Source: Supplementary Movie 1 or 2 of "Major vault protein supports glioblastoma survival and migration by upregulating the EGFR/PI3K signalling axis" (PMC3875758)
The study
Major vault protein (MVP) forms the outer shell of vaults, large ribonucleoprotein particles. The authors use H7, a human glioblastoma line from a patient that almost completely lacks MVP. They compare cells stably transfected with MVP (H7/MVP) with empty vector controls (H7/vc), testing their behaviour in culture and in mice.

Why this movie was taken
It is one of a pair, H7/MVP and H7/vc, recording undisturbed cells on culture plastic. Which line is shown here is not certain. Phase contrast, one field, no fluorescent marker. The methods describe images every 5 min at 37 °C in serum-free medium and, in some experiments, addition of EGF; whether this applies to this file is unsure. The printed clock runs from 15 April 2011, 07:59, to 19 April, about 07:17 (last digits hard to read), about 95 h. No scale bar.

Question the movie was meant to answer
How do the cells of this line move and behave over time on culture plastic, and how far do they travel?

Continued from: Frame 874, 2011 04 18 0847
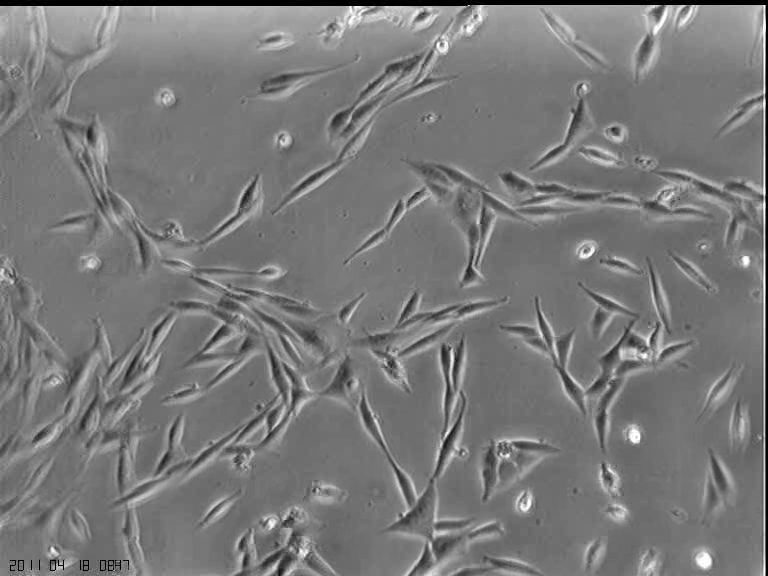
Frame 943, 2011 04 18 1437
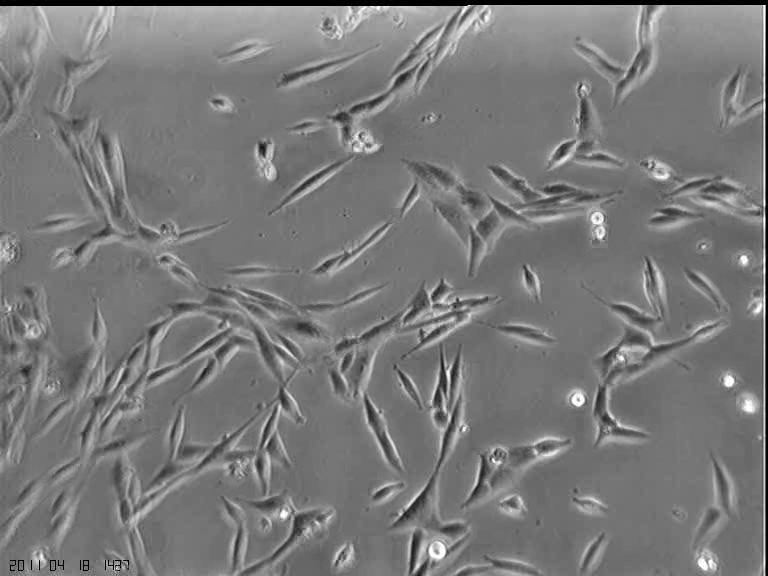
Mitotic-type rounding appears to be pruning the network's edges. In the three-armed group at right, the lower spindle cell detaches by 10:47 and rounds by 12:47, still a sphere at 14:37; its former partners separate too. Near the right edge, one spindle cell rounds by 11:47 and its neighbour by 13:37. Both probably dismantled focal adhesions as cortical actomyosin contracted, but neither has visibly divided.

The intensely refractile sphere below the right-hand group re-spreads by 09:47 as one visible cell. By 14:37 it and a neighbouring cell form a branch off that group, so reattachment restores links without proven division. Nearby, the isolated refractile cell meets a spindle neighbour by 09:47, and a refractile doublet later occupies that spot. Contact may therefore have made this pair, so my earlier use of doublets as evidence of division needs caution where ancestry was not followed.

The upper-right strand loses the edge group again by 12:47, and the hub's lower arm releases the triangular cell. The presumed daughters' chain briefly links leftward, then breaks, consistent with traction exceeding adhesion.

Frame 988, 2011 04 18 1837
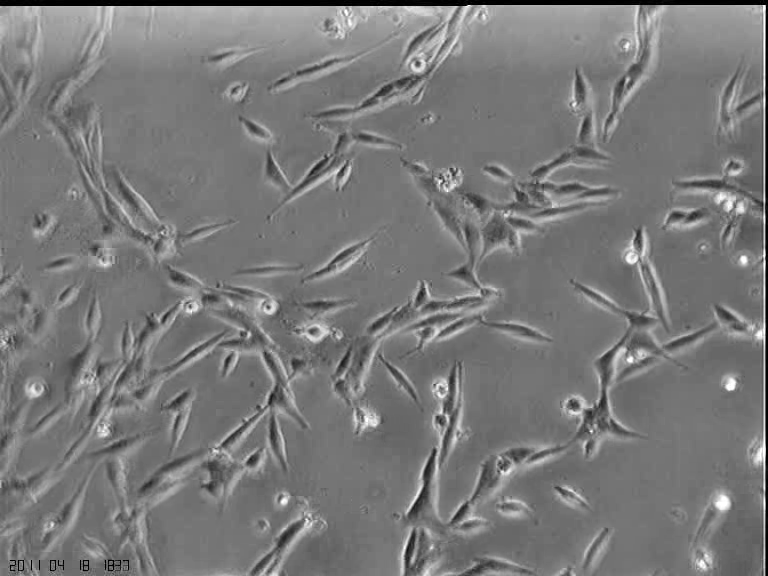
Rounded cells are returning to the substrate and re-entering the network as others leave it. At upper centre, the refractile cells at the strand's end flatten by about 16:30 and join the isolated spindle below, while a refractile pair to their left becomes two separate spread cells. Both fit cytokinesis followed by integrin-based spreading, but neither mitosis was followed.

At right, a refractile doublet drifts to the tip of a spindle cell by 17:07. One partner elongates there and the other stays round, so paired cells need not share a fate.

Protrusions also rebuild links: the broad-celled group reaches the central arm, and the right-hand group's lower branch joins the chain to its left by 17:07. The sphere beside that branch is duller by 18:37 but still unspread.

Meanwhile, the spindle below the central arm rounds and looks multilobed by 17:47, then blebs. A blebbed mass also appears on the broad-celled group by 18:37. Both could be dying, though mitotic cells bleb too.

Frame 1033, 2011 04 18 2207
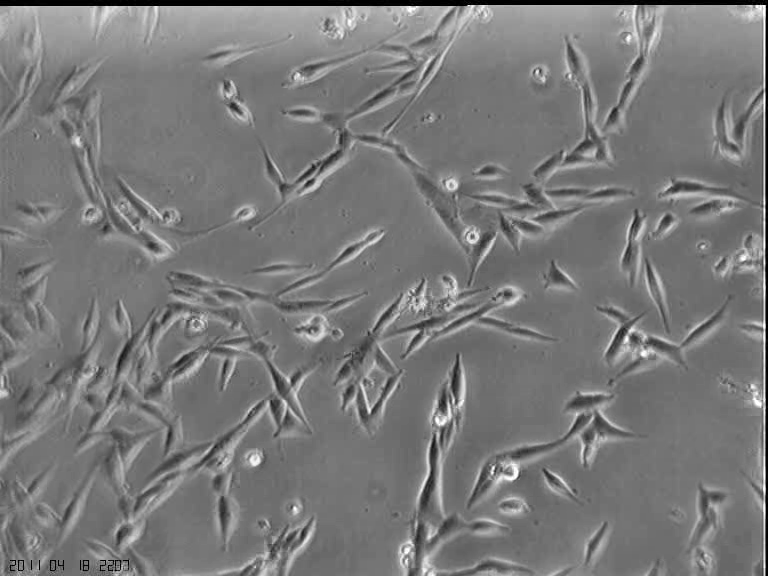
Most of the rounded cells prove viable, settling back onto the plastic while old links give way. The blebbing spindle below the central arm is replaced by 19:27 by slender attached cells, a V-shaped pair by 22:07, so mitotic blebbing now looks likelier than death. At right, the round partner at the spindle tip elongates by 20:17, correcting my suggestion of different fates: it only spread later. The dull sphere on the right-hand group's lower branch also flattens, as one visible cell, by 19:27, just as the bridge above it parts.

Death still seems probable for the blebbed mass on the broad-celled group, which shrinks to a small round body. A long-refractile sphere near the right edge gives way to ragged granular material by 22:07, suggesting fragmentation.

The broad-celled group joins the upper-centre chain by about 20:17 but later loses the central arm. A tapered cell leaving the left chain pays out a long, thin tail, presumably because rear adhesion outlasts forward traction.

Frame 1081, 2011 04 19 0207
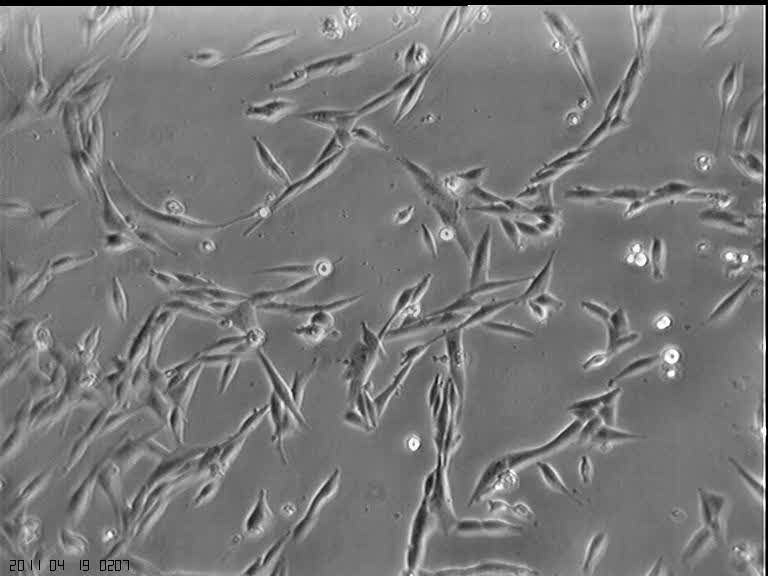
The network is re-routing through its middle while dividing-type rounding breaks links at the right. The upright column sends its tip cell up to the group above, bridging them by about 01:37, and the broad cell overhead gains a link to that group through a spindle while losing the upper-centre chain. Protrusion probably makes each new junction and actomyosin traction opens the old one. The trailing cell from the left chain has met the upper-centre chain, so its tail now serves as a bridge.

Round cells in the cluster beside the broad cell flatten by 02:07, consistent with mitosis. At right, a long spindle is a sphere by about 00:45 and a doublet by 01:37. Its neighbour becomes a cluster of several refractile spheres, which fits death by blebbing or abnormal division. An arm of the nearby cluster also gives way to a sphere by 02:07.

One sphere seems to drift from the lower-left chains to beside the column within about three hours, without spreading; that is probably flotation, not migration.

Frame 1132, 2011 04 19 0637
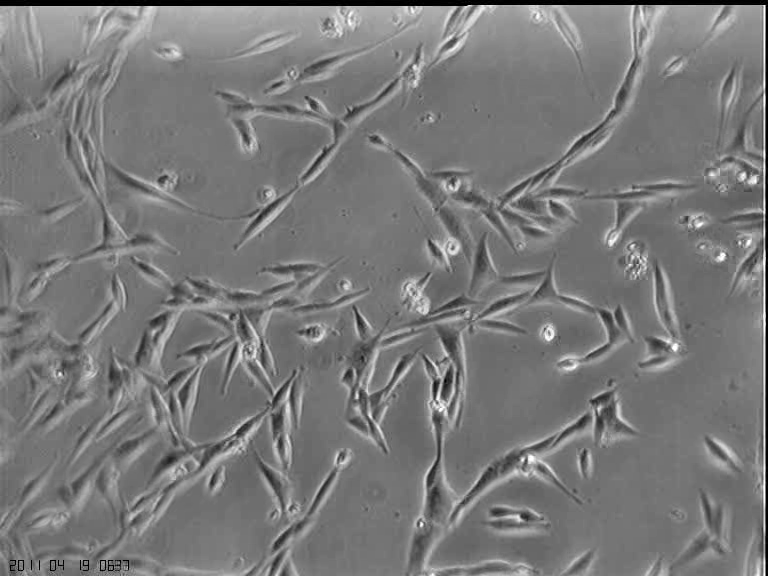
The cells sort themselves into those that re-spread and those that disintegrate, while protrusion keeps rebuilding links. At right, the blebbed sphere at a spindle's tip gives way by 04:57 to short attached cells with a small bright remnant, so blebbing again does not prove death. The sphere above it spreads within 40 minutes of 04:17 and joins the neighbouring spindle end to end, presumably by integrin adhesion. In contrast, the cluster of several spheres becomes ragged granules by 06:37, which favours death over abnormal division. The drifting sphere breaks up against the column, fitting a floating, dying cell.

The curved cluster bridges to the central arm by 04:17 and holds, while a cell at that arm's tip rounds, detaches and stays refractile for over two hours, its fate open. The lower-right branch reaches the column. At upper centre, the isolated spindle shortens, then elongates upward to the chain, so this shortening was migratory repolarisation rather than proven mitosis.

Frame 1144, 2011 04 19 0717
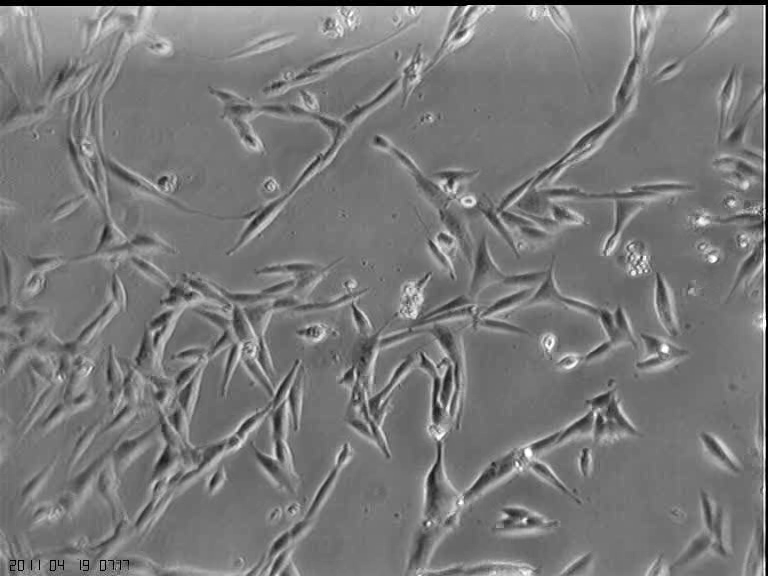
The cells end the recording still exchanging grip on the plastic for roundness, but the bridge from the curved cluster to the central arm holds to the last frame. The exchange is in the upright column: a cell there is refractile and lobed around 06:37 to 06:47 and a compact, smooth sphere by 07:17. It moves down the column as it rounds and ends above a thin neck, already narrow beforehand, that still joins it to the column's lower part. This suits mitotic entry, in which focal adhesions are taken apart and retraction fibres left behind in other cells (PMC9106588), but no division is seen, and detachment or death remains possible.

Refractile cells near the right edge give way to elongated ones, so adhesions re-form just as quickly. At right, the long spindle shortens away from the pair with the bright remnant. The detached sphere near the arm's tip and the granular clusters still do not spread; only the clusters look convincingly dead.

Over four days, the cells stayed motile and proliferated within a constantly rewired network, but without a scale or known line, neither distance in micrometres nor an MVP effect can be assigned.

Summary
These glioblastoma cells form a motile, proliferating population. They crawl, probably by actin protrusion and actomyosin retraction, attach to neighbours and round up to divide. On 15 April at 07:59, they are mostly scattered. By 19:58 many have joined loose chains, and by 16 April at 07:58 these link into branching strands around open plastic. At 12:33 and 12:43 the whole field shifts, but attached cells keep their arrangement while several round cells are lost or moved. The partner recording shifts in the same minutes, so the plate or stage was handled.

Clear divisions occur before this disturbance (16 April, 05:23 to 07:28) and recur after it, and the area covered by cells and their halos rises from about 15% to about 41% of the field. The network never settles: the upper-right strand breaks by about 19:00 on 16 April, rejoins by 00:37 on 17 April and later parts and reconnects repeatedly. Traction and rounding probably open links, while protrusion and daughter spreading make them. On 18 and 19 April many rounded cells, some blebbed, give way to spread cells, whereas a few become ragged granular clusters, probably dead.

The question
The movie answers this partly. It shows how the cells behave: spindle-shaped cells migrate, meet, hold on, release and divide, so scattered individuals (15 April, 07:59) become strands (16 April, 12:43) and then a denser, rearranged network (17 April, 15:07; 18 April, 14:37; 19 April, 07:17). Cells move within this network, but many remain tethered to neighbours, so movement need not bring net displacement.

Distance can be given only in body lengths. Before the disturbance, bodies that could be followed unmerged for four hours moved a median of about 0.2 body length net, and the top tenth more than 1.4. This includes round and dead cells and favours slow ones, so it understates the movers. The same measure in the partner field gave about 0.1 and 0.3, and its cells grew as compact islands rather than open strands. That suggests a real difference between the two lines, but starting density also differed and neither file says which line carries MVP, so no MVP effect can be assigned.

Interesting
Contact often leads to chains rather than dispersal. This could mean weak contact repulsion, cadherin adhesion or following of deposited matrix. In paediatric glioma cells, N-cadherin contacts change migration according to the surroundings (PMC10937189). I am confident of the chains but not their cause. N-cadherin blockade, or seeding cells on matrix left by earlier ones, would separate these.

Rounding sometimes opens links (about 22:40 on 17 April to 01:47 on 18 April), yet a central-arm cell divided without breaking its chain (17 April, 17:25 to 18:54), and two new daughters spanned a gap between groups (17 April, 17:35 to 18:44). Division may therefore build this network as well as interrupt it. Confidence is moderate. Histone and cadherin reporters would test this and distinguish mitosis from rounding without division.

Doublets mislead. Some pairs formed when separate cells met (15 April, about 18:28) and some rounded cells re-spread as one. Three divisions follow the 16 April disturbance, but others preceded it and sampled counts of bright round bodies did not rise (18 before, 17 after), so a response to handling or EGF is not supported. A FUCCI reporter with mock and EGF additions would tell.

